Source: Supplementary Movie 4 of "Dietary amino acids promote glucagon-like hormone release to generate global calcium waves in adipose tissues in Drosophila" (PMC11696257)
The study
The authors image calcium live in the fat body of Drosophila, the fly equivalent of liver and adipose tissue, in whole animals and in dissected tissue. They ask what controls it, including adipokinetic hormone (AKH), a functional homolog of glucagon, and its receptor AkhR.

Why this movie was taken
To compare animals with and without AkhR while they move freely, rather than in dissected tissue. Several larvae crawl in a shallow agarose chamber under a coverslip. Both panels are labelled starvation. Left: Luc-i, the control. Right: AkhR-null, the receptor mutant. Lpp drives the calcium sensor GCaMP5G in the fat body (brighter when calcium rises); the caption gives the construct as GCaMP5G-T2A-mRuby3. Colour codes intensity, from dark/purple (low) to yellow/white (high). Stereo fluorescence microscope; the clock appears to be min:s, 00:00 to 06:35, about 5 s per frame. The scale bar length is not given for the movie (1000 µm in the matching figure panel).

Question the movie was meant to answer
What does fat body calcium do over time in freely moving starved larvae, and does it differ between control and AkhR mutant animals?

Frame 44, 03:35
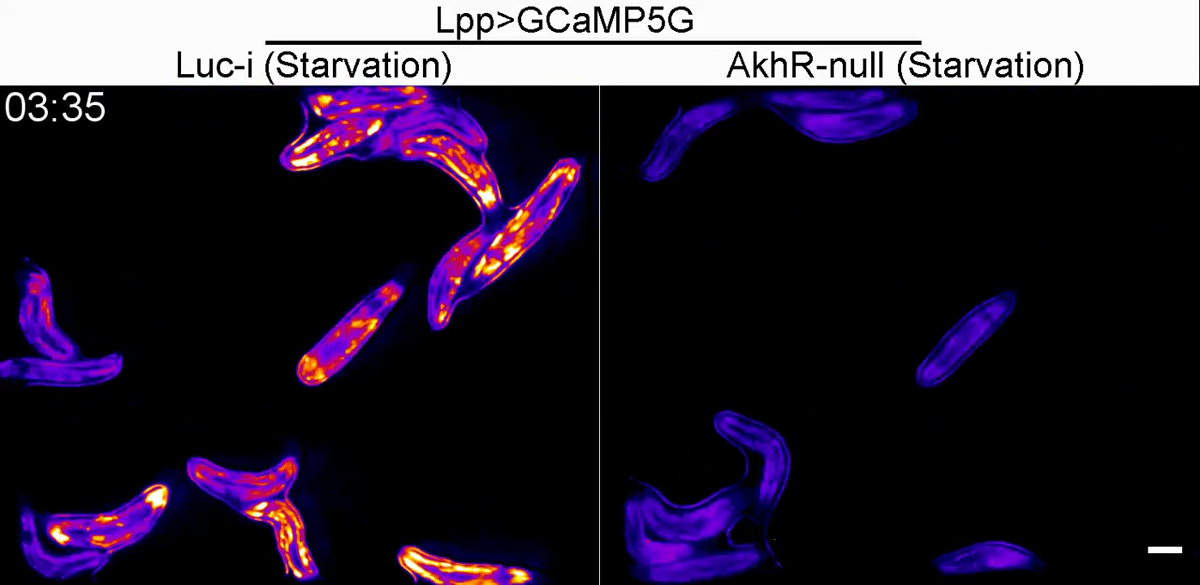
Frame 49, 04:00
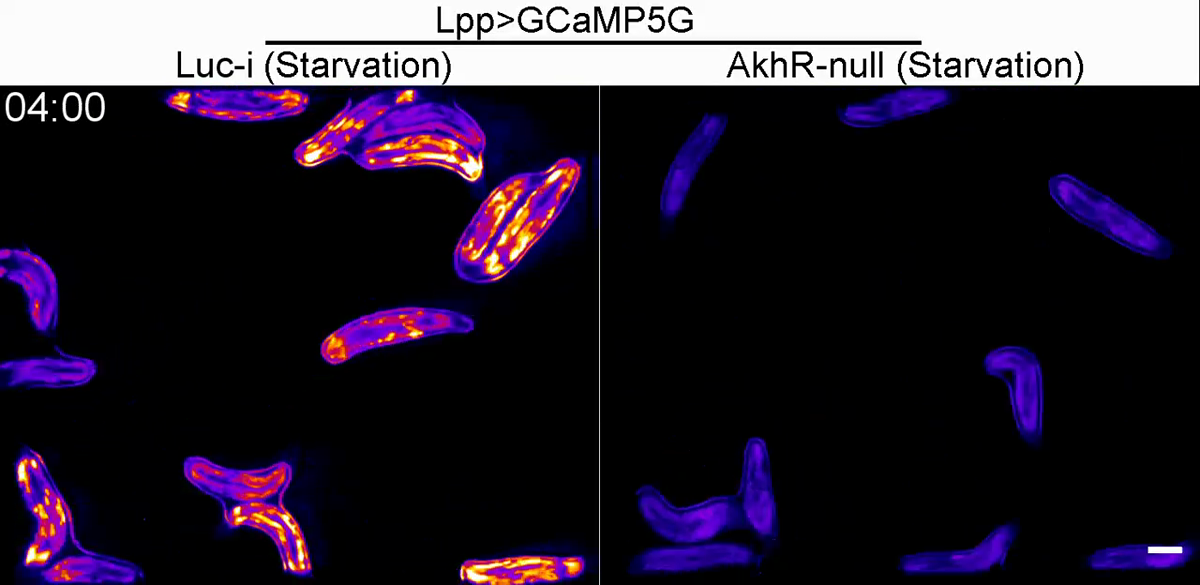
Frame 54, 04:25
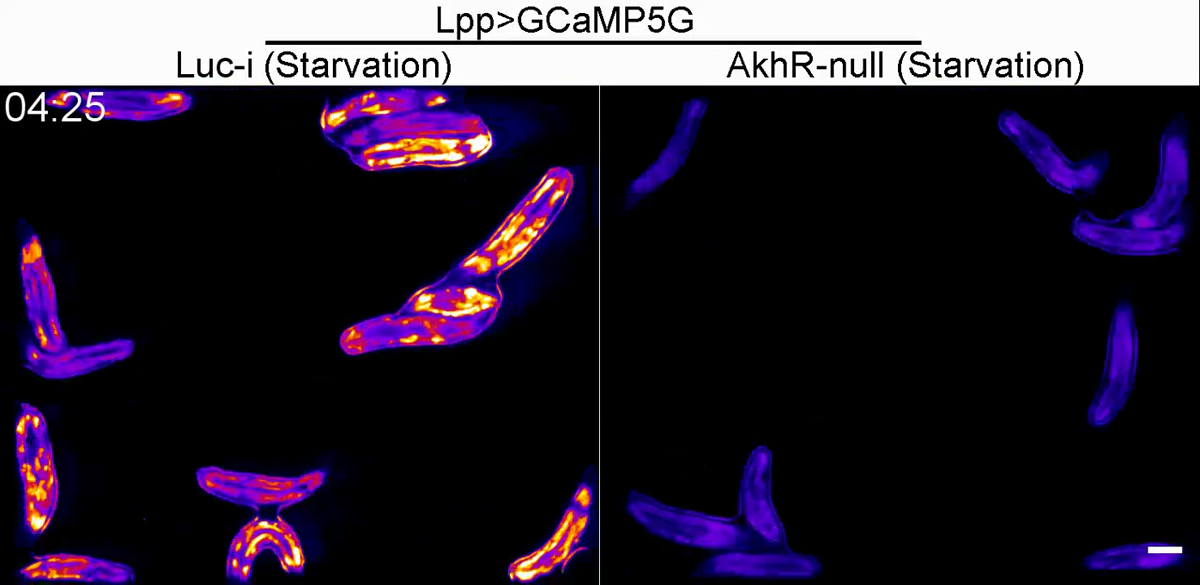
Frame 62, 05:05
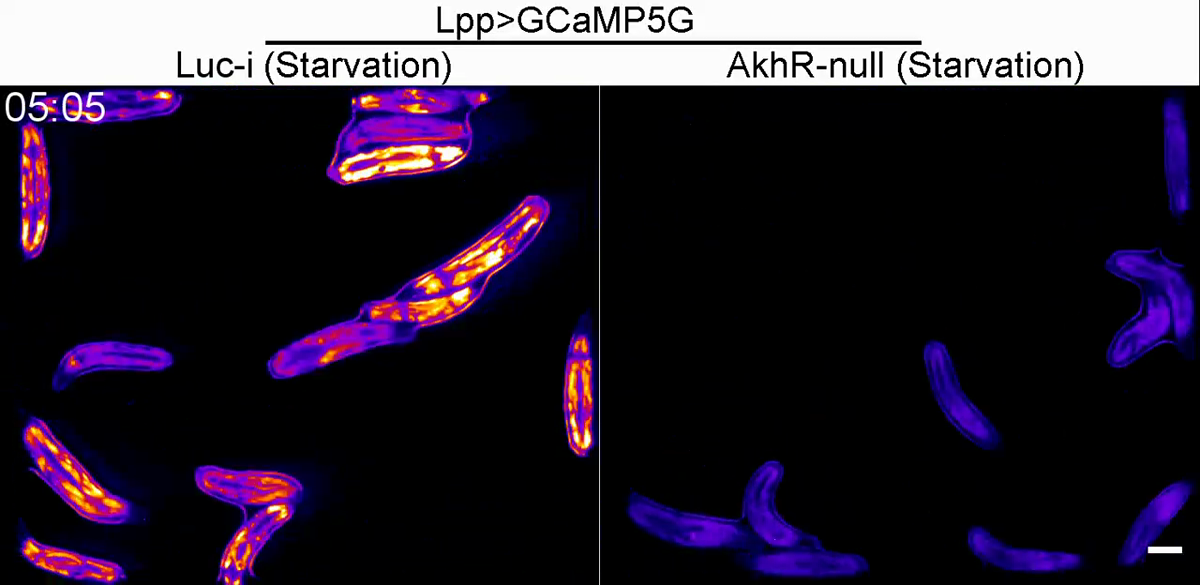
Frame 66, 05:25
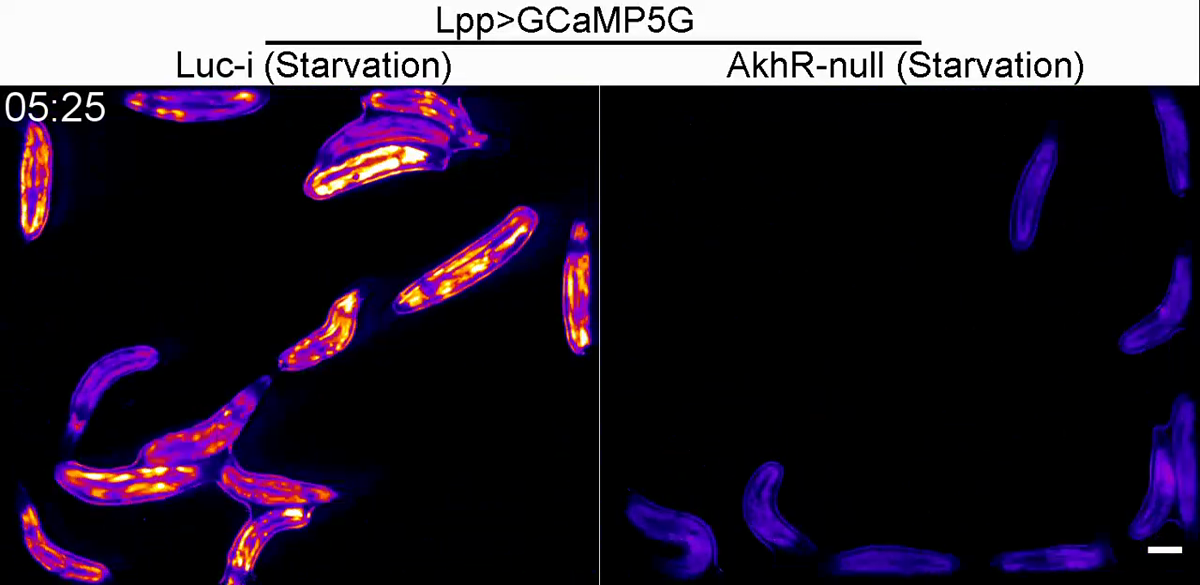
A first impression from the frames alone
Slow calcium front crosses the fat body of an unrestrained, nearly still larva in about a minute. Seen: one end switches on at 03:55 to 04:00, the second quarter follows by 04:25, and the far end is active by about 05:00, while the starting end dims only slightly. Established: fat body cells share the same hemolymph, and an immobilised larva in the same study shows head-to-tail sweeps of similar length. Inference: the wave is not a product of restraint. The starting end stays high, so this looks like a spreading switch-on rather than a narrow pulse. Relay through gap junctions, a travelling AKH bolus or graded sensitivity could each produce the order.

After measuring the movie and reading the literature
Calcium sweeps head to tail in free larva
In one unrestrained starved fly larva, calcium in the fat tissue rose at the head and reached the tail about 50 seconds later, a kind of wave the source paper already describes and pictures in freely moving larvae.

Limits first. The calcium-insensitive reference channel is not in this movie, so a contribution from posture cannot be fully excluded, and the mechanism cannot be tested from it. The claim rests on one larva. Of three control larvae I followed whose head lit up, only this one showed a head-to-tail order: another went head, tail, middle, and in a third a small head spot never spread.

The fat body of the fly larva shows calcium waves when the glucagon-like hormone AKH is released. The first reader saw a larva light up from one end over about a minute, and argued that the wave does not need restraint and is a lasting switch-on.

The event is real. In the straightened larva the first two fifths reach half their rise together at about 240 s, and the others at 256, 280 and 291 s. Brightness rises two- to three-and-a-half-fold. The rear part looks somewhat wider as it brightens, but its brightness more than doubles while width grows by 12-37%. The starting end is the head, a thin, dim, swinging tip. If the bar is 1 mm, the front moves at roughly 40 um/s. No AkhR-null pixel passes the activity threshold in 10 of 10 sampled frames.

Head-led waves also occur in one immobilised larva in each of Movies 1 and 6, but two of five orderable waves there are not strictly head to tail, because the tail rises early. They are absent in the AkhR-null panel.

The paper already states that free larvae have global waves and that restraint is not the cause. Supplementary Fig. 1C shows two such larvae with head and wave maximum marked, and Supplementary Fig. 3B plots the period of in vivo waves. Its global wave speed, about 40 um/s, matches mine. Its gap-junction and heartbeat experiments favour AKH carried in the hemolymph; that is the paper's inference, untested here.

The switch-on claim is not supported. In immobilised controls a region typically stays above half maximum for 70-105 s in Movie 1's first two waves, though 30-60 s in its third and 20-85 s in Movie 6. A broad pulse therefore resembles a step for a minute. Here the second and third fifths fall by 355 s, but the head fifth stays high, which is the one measurement that still favours the first reader.

Conclusion: a real, ordinary example of the paper's own wave, with nothing new left.

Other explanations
1) Rolling or posture (about 5%): it moves at onset and the tail fifths widen somewhat, and no reference channel is available. Against: brightness in fifths 4-5 more than doubles while width rises about 12-37%, and moving AkhR-null larvae never reach these levels. 2) Gap-junction relay (about 2%): against, over ten times the paper's local wave speed, and the paper reports global waves with Inx2 knockdown; Inx2-i panel of Movie 6 still shows waves. 3) Graded sensitivity to a uniform hormone rise (about 3%): not excluded by this movie; with the heartbeat stopped by chloroform, activity is confined near the head in the paper's Fig. 4C, which argues against it. The head-tail-middle order of another larva fits regional sensitivity better than a simple travelling front. 4) A lasting switch-on distinct from the known wave: not supported, except that the head fifth stays high to 355 s.

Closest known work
PMC11696257 (source, opened): same phenomenon, preparation, direction, speed and conclusion about restraint; this particular larva is not plotted. PMC11213180 (its preprint, opened): same statement. Nothing is left as new beyond one more example. Seen only as search results, not opened: PMC4980486 (wing disc calcium waves), PMC6180170 (liver lobule calcium waves).

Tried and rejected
Opposite direction: rejected, the starting end is the head. Lasting step: not supported. Rolling: width and peak brightness compared, does not account for the size of the rise. Repeated frames: every consecutive pair differs. Saturation at most 0.3% of control pixels in sampled frames. Colour inversion approximate (median residual 8-10 levels, 90th percentile about 40), so values are ordinal. Missing: mRuby3 channel, systematic tracking of all larvae, direction in Movie 13.

